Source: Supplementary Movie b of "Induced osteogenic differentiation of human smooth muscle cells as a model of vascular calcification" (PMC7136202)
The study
The authors culture primary smooth muscle cells from human arteries, one healthy commercial coronary sample and five pathologically altered patient samples, and compare culture media for their effect on cell markers, contractility, proliferation and response to osteogenic stimulation, to build an in vitro model of vascular calcification.

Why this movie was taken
It is part of a contraction assay. Cells were stimulated with 10 µM carbachol in their own expansion medium and filmed at 37 °C and 5% CO2 with a 5× or 10× objective. Movies a to f cover this condition; by their order, b is probably donor ID2 (altered artery, VascuLife medium), but no label confirms the donor. Single panel, greyscale transmitted light, no fluorescent marker. The assay is described as 15 min; the printed clock (h:min:s) runs from 0 to 6 min 15 s in the usable frames. Only about 5 of the 125 frames are distinct, so the picture holds still and then steps. Scale bar 250 µm.

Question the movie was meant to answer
Does the area or shape of individual cells change during carbachol stimulation, and if so, in which cells and by how much?

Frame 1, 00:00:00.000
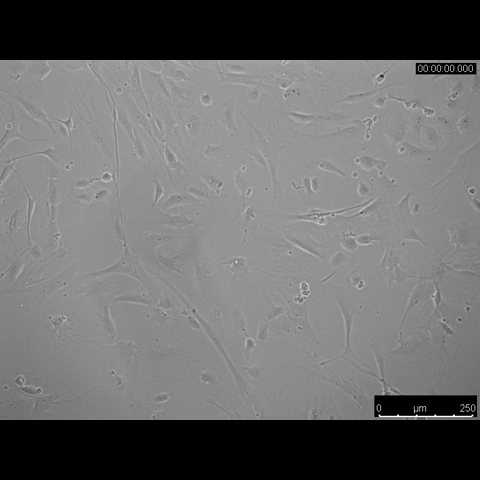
These are primary smooth muscle cells from a human artery, probably the altered-artery donor ID2, attached singly to a culture surface rather than wrapped around a vessel. In such cells, carbachol can activate muscarinic receptors, typically M3 coupled to Gq. IP3 then releases stored calcium, calcium-calmodulin activates myosin light-chain kinase, and RhoA/ROCK sustains the response by restraining myosin phosphatase. Actomyosin then pulls on the focal adhesions. A cell loses area only if its adhesions slip or its edge retracts; otherwise it can build tension without changing shape. Cultured smooth muscle often loses receptors and contractile proteins, so a response is not guaranteed.

The population is sparse and mixed. Some cells are drawn into spindles several hundred micrometres long, consistent with a polarised, tensioned cytoskeleton. Others are broad and so thin that their edges barely show, as in spread, synthetic-like cells, though shape alone cannot establish phenotype. Small, compact cells and beaded, refractile clusters are also present; the clusters are probably dying cells or fragments. The gaps leave many cells free to shorten, with little neighbour contact to hold them. This is the clock's zero reference: rounded cells here cannot be counted as contracted, and whether carbachol has already begun acting is not visible.

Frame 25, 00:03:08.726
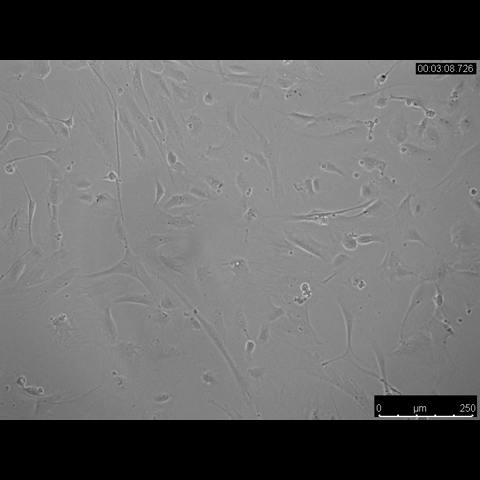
Over these three minutes the population does not contract as one; a few weakly held cells pull in while most keep their outline. The long spindles, including the central bundle and the branched cell, keep their length and end points beyond a shift of about 3 µm shared by the whole field. Their adhesions have held, so they either did not respond or built tension without shortening.

The clearest area loss is in a narrow cell beside the tips of two spindles at the field's margin. It is still stretched over at least 70 µm at 1:04, but by 2:06 it is a refractile ball about 30 µm across, so its adhesions let go within one minute. In that same minute a cell along the upper spindles loses its tapered neck and rounds, and a thin granular cell under the beaded chain narrows into a thick, refractile strand. Actomyosin pulling on weak adhesions could do all three, but detachment or early death could too.

Beside the longest spindle, two small cells differ. The refractile one steadily draws in its beaded process by about 30 µm, while the angular one below it flattens and sends a thin process toward the spindle. Such mixed changes suggest ordinary edge remodelling at least as much as a carbachol response; without an unstimulated control the cause stays open.

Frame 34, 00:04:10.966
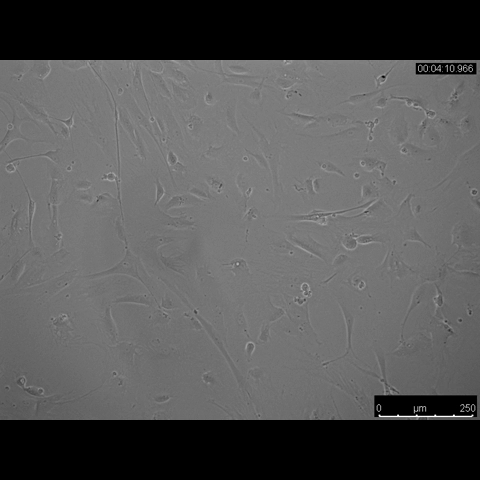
One of the broad, thin cells now lets go of part of its edge, while the population still shows no wave of shortening. This cell, lying in the middle of the field below two other flat cells, had kept a ragged, lobed margin for three minutes; within this minute the lobes withdraw and a granule at the margin moves inward by roughly 20 µm. The tapered end of the broad cell just above it also disappears from beside its neighbour. Adhesions at a thin edge have probably failed under the tension already in the cell, so the sheet recoils. Migrating cells retract their rear in the same way without any agonist, so this is not proof of a carbachol response.

The central spindle bundle and the branched cell keep their end points and outlines; their force is still balanced by their adhesions, and this view cannot tell rising tension from no response.

The balled cell by the spindle tips stays compact, and so does the rounded one along the upper spindles; neither respreads. Beside the longest spindle, the refractile cell keeps only a short, beaded stub of its process and the angular cell's thin process now reaches the spindle. Neither reverses its earlier change.

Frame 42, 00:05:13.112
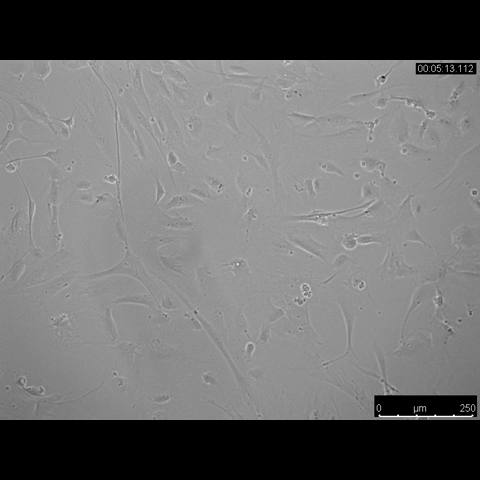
The broad cell that let go of its edge keeps drawing it in, but more slowly: its marginal granule moves a further 10 µm or so, about half the previous minute's distance. A retraction that slows like this fits a sheet recoiling until its remaining adhesions take the load, though active actomyosin pulling could follow the same course.

The rest of the population holds. The central spindle bundle and the branched cell keep their outlines and end points, the cell balled up by the spindle tips and the rounded one along the upper spindles stay compact, and the refractile cell beside the longest spindle shifts and reshapes slightly without extending its process again. The brighter field is illumination, not cell spreading.

In responsive smooth muscle, the calcium rise takes seconds and shortening usually follows within a few minutes; carbachol also resists cholinesterase, so its signal should not fade quickly through breakdown. The general stillness therefore makes a slow, population-wide shortening less likely here. In one study of cultured human coronary smooth muscle, many cells gave no calcium response to carbachol, and raising the transcription factor MRTF-B, which drives M3 receptor expression, strengthened it [PMC8446542]. Receptor loss is therefore plausible, but force held isometrically against firm adhesions would look the same; calcium imaging or traction measurements would be needed to separate these.

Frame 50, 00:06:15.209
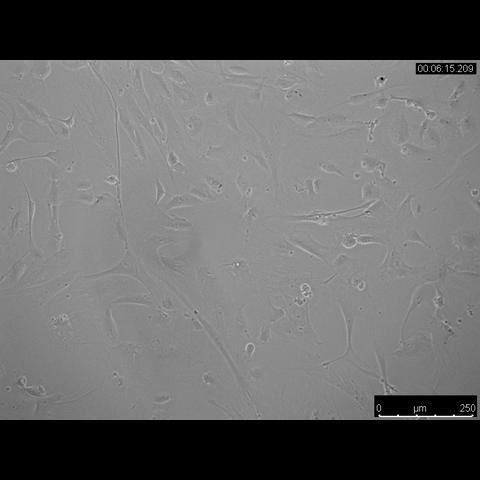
One small, refractile cell near the margin, above the beaded chain of cells, abruptly loses its hold on one side while the population still does not shorten together. Its thin process, at least 40 µm long a minute ago, is gone, and the body is a compact shape about 40 µm across with two short horns. Nearby cells look equally sharp before and after, so the loss is real. Actomyosin could have pulled in a weakly attached process, with or without carbachol, but detachment or early death fits too.

The broad cell in the middle of the field draws its edge in a little further, by less than 10 µm, leaving a smooth, wedge-shaped margin where the lobes were. Since 3:08 that edge has withdrawn about 40 µm in all, so area loss is not limited to small cells.

Beside the longest spindle, the refractile cell is smaller and keeps only a faint stub, so its process has withdrawn rather than moved back and forth. The cell balled up by the spindle tips stays compact, and the central spindle bundle and branched cell keep their outlines and end points, so their adhesions continue to hold.

Isometric tension remains untested, and six minutes is less than half of the described 15-minute assay, so later shortening cannot be excluded.

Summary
These arterial smooth muscle cells are spread singly on a culture surface. Muscarinic receptors, if still expressed, would signal through calcium and RhoA to raise actomyosin tension, and a cell would lose area only where its adhesions gave way. The movie shows a mostly stable population in which single cells let go at different times.

Between 1:04 and 2:06, a narrow cell beside the spindle tips at the margin became a ball, a cell along the upper spindles rounded, and a thin granular cell under the beaded chain narrowed. From 3:08 to 6:15 one broad, thin cell drew in its lobed edge by about 40 µm, fastest in the first minute. Between 5:13 and 6:15 a refractile cell above the beaded chain lost its thin process. Beside the longest spindle, a refractile cell withdrew its process while its neighbour extended one to the spindle.

The recording continues past the noted frames, at about one image a minute, to 14:33. Further single retractions follow: a small oval cell between 8:19 and 9:22, a cell lying along the longest spindle between 11:26 and 12:28, and another broad cell between 13:30 and 14:33. The central spindle bundle and branched cell keep their length to the end; they were either unresponsive or held tension against firm adhesions.

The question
Yes, for individual cells, but not for the population. The marginal cell shortened from at least 70 µm to a ball about 30 µm across within one minute; the field's edge cuts it, so the true loss may be larger. The cell above the beaded chain lost a process of at least 40 µm within one minute. One broad cell withdrew one edge by about 40 µm over three minutes. The cell lying along the longest spindle went from about 85 to 45 µm between 11:26 and 12:28. The two cells of the central oval pair stay within the same outline to 6:15, becoming only paler. I have no reliable whole-area value for the thin cells, whose edges barely show. Without an untreated control, the changes cannot be attributed to carbachol.

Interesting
First, the retractions are staggered across the whole recording, and the overall change per minute is about as large at the end as at the start. That fits independent adhesion failures or ordinary migration better than one synchronous response to the drug. Confidence is moderate, because slow or patchy responders would also be staggered. Filming before and after vehicle, carbachol, and carbachol with atropine would test it.

Second, the oval cell just above the end of the central spindle bundle becomes squarer and paler by 3:08 and looks tented toward the bundle from 4:10. It may be flattening and making contact with its neighbour. I am moderately sure of the shape change, but not of contact or of any gain in area. Labelling actin, paxillin and N-cadherin, with faster imaging, would test this.

Third, the cell that balled up shows no respreading to 14:33. This may reflect a weakly attached or dying subpopulation that an area assay could misread as contracting. Confidence is moderate that adhesion differs and low that death is involved. Annexin V and a viability dye, plus traction microscopy and washout to look for respreading, would separate these.

